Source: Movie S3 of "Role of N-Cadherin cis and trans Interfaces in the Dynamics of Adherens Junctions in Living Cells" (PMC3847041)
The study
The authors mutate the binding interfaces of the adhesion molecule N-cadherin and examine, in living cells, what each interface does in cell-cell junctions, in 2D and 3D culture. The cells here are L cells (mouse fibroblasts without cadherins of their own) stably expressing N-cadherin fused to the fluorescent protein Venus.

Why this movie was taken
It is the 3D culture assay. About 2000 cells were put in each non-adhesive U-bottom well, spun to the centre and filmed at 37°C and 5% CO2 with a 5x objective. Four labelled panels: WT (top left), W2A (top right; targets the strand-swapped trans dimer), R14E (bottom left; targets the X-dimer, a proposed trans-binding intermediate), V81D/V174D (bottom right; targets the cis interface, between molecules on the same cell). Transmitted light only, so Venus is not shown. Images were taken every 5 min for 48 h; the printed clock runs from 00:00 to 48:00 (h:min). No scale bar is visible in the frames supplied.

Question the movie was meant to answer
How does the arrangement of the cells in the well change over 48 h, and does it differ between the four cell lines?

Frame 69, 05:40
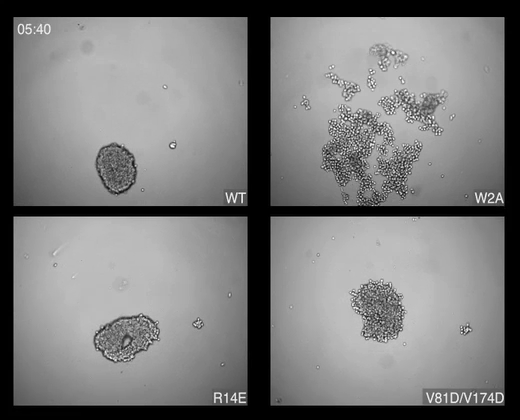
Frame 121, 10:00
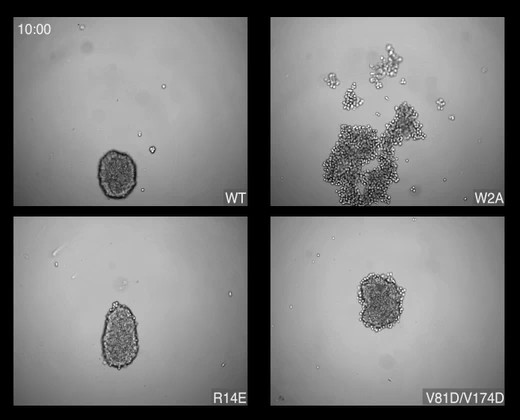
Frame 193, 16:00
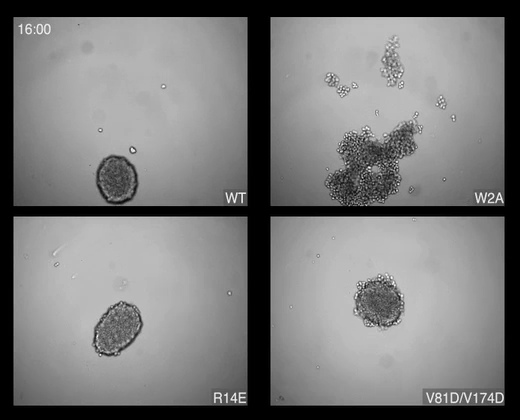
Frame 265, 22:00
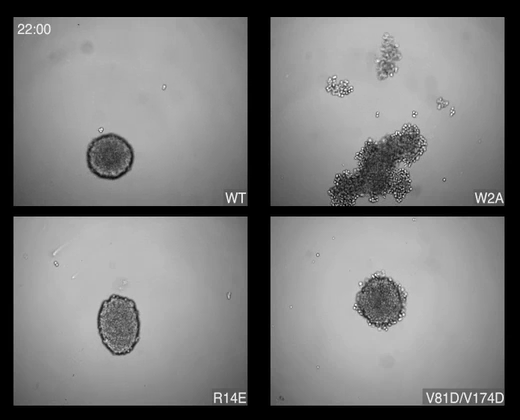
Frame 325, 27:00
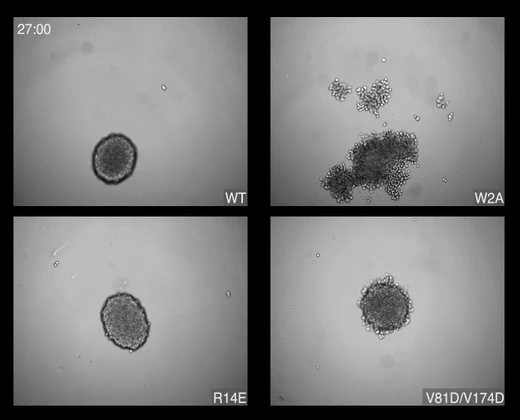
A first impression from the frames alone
A persistent layer of rounded cells sits outside a sharply bounded V81D/V174D core. Seen: by about 05:25 individually outlined round cells surround a darker core with a definite border. They remain visible to 48:00, with changing abundance and patchiness. Known: less adhesive cells tend to sort to the outside of mixed aggregates. Inference: the line may contain a low-expressing or weakly adhesive subset, or cis contacts may be needed for surface cells to flatten. Dividing or dying cells could also collect there. The abrupt core-fringe step suggests two states rather than uniformly weaker adhesion.

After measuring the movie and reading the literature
Loose round cells coat the cis-mutant clump
In the one filmed well, a clump of cells carrying N-cadherin with a mutated side-by-side (cis) contact became compact but kept a loose coat of round cells for about two days, while the normal clump stayed smooth and another mutant became smooth; why those cells stay outside was not tested.

What decides the cause could not be tested: nobody tracked cells between core and coat, measured Venus or viability per cell in this well, or showed replicate wells or a second clone. What follows is a confirmed appearance with an open cause.

The coat is real in the one V81D/V174D well filmed. Bright round cells and short chains stay outside a dark-edged body to 48 h, though a sharply bounded core is convincing only from about 10-13 h, not 05:25. On 64 sampled frames the outer band is brighter than in both WT and R14E in 62, including 49 of 49 after 16 h. The two exceptions are early. The difference survives the focus change at 27:10.

The time course is the informative part. R14E starts with as much fringe as the cis mutant and then loses it; the cis mutant's falls by about half and levels off. The coat thus looks like an unfinished stage of compaction that R14E passes through. The layer lasts but its pattern does not: outline memory, corrected for in-plane rotation, reaches chance by about 4 h. Rolling out of plane could do this, so exchange with the core is not shown.

It recurs in one further spheroid: in Movie S4, V81D/V174D has more protruding area than WT and R14E in 40 of 40 views of single spheroids. Figs 7A and S3C show outlying cells too; the S3B section has no obvious coat.

The simplest account is that surface cells with few neighbours cannot keep contacts in a line whose 2D junctions last 6% of the time against 82% in WT. Against it, established V81D/V174D cells in 2D are spread with full contacts. The first reader's low-expressing subset has tempting support, since outlying cells in Fig S3C are green-poor, but WT and R14E rims look similar and protrusions are dim in every line. The sharp step does not demand two cell states. Mitosis is unlikely to dominate, since clusters last 2.5 h. Death may contribute, with G418 in the medium.

The paper reports lower roundness and disordered junctions but, in passages read, no coat, and it segments each aggregate as one object. The nearest paper opened finds peripheral unincorporated colon-cancer cells and traces them to lost adhesion molecules. What is left as new is the cis-mutant L-cell case and its time course. The link to the cis interface is inferred. The test is to enrich and re-aggregate coat cells with per-cell Venus and viability.

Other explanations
1. Low-expressing or weakly adhesive subset sorted outward, about 25%. For: in Fig S3C detached cells are laminin-rich with little or no green (green is taken to be Venus, the caption does not name it); fringe clumps are dim in Fig 7A/S4. Against: WT and R14E rims are also laminin-rich and green-poor; protrusions are dimmer than the rim in 40 of 40 views in all three lines, so thickness confounds dimness; no Venus-negative cell is obvious in the single V81D/V174D fields of Fig 4A and S2, too few cells to exclude a minority, though S2 borders vary in brightness.
2. Dying or shed cells, about 15%, probably a contributor late. For: darker ragged clumps around frames 340-370; medium contained 600 ug/ml G418, which could kill cells that lost the transgene (inference; this would link rivals 1 and 2). Against: many detached cells have intact-looking nuclei; fringe present from 6 h. No death marker.
3. Mitotic rounding as main cause, about 3%. Clusters last 2.5 h; WT and R14E also enlarge without a coat.
4. Optical artefact, about 2%. Survives refocus; seen in fluorescence and section.

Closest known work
PMC3847041 (source, opened): same movie and line; reports lower roundness, not the coat.
PMC5773514 (opened by passages): nearest. In U-shaped non-adhesive wells, single unincorporated cells sit at the periphery of HCT116, DLD-1 and SW620 spheroids; enriched, they stably lack P-cadherin, alpha-catenin or E-cadherin. It has the enrichment test missing here. Left as new: a coat in a cadherin cis-interface mutant of L cells, followed over 48 h, against an X-dimer mutant that clears it.
PMC3925315 (opened by passages): E-cadherin-null ES cells envelop wild type; N-cadherin-null cells intermix; differentiated cells go outside regardless. Deliberate mixtures.
PMC10511042 (opened by passages): alpha-catenin tension hypersensitivity affects spheroid rounding; no coat in passages read.
PMC7788919, PMC3196507 (abstracts only): sorting by cadherin level.

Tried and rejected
First segmentation caught panel borders and clock text; replaced and checked by eye. Checks returned no output and were not used. Movie S4 brightness as an expression test: rejected, protrusions are dim in every line. Fig S3C green loss as proof of a low-expressing subset: rejected, WT and R14E rims look alike. Fixed long-term position of the fringe: not supported, correlation reaches chance by about 4 h. "Abrupt step means two states": rejected as inference, geometry gives the same step. Movies S1/S2 as an expression-spread test: only one small field per line, inconclusive.

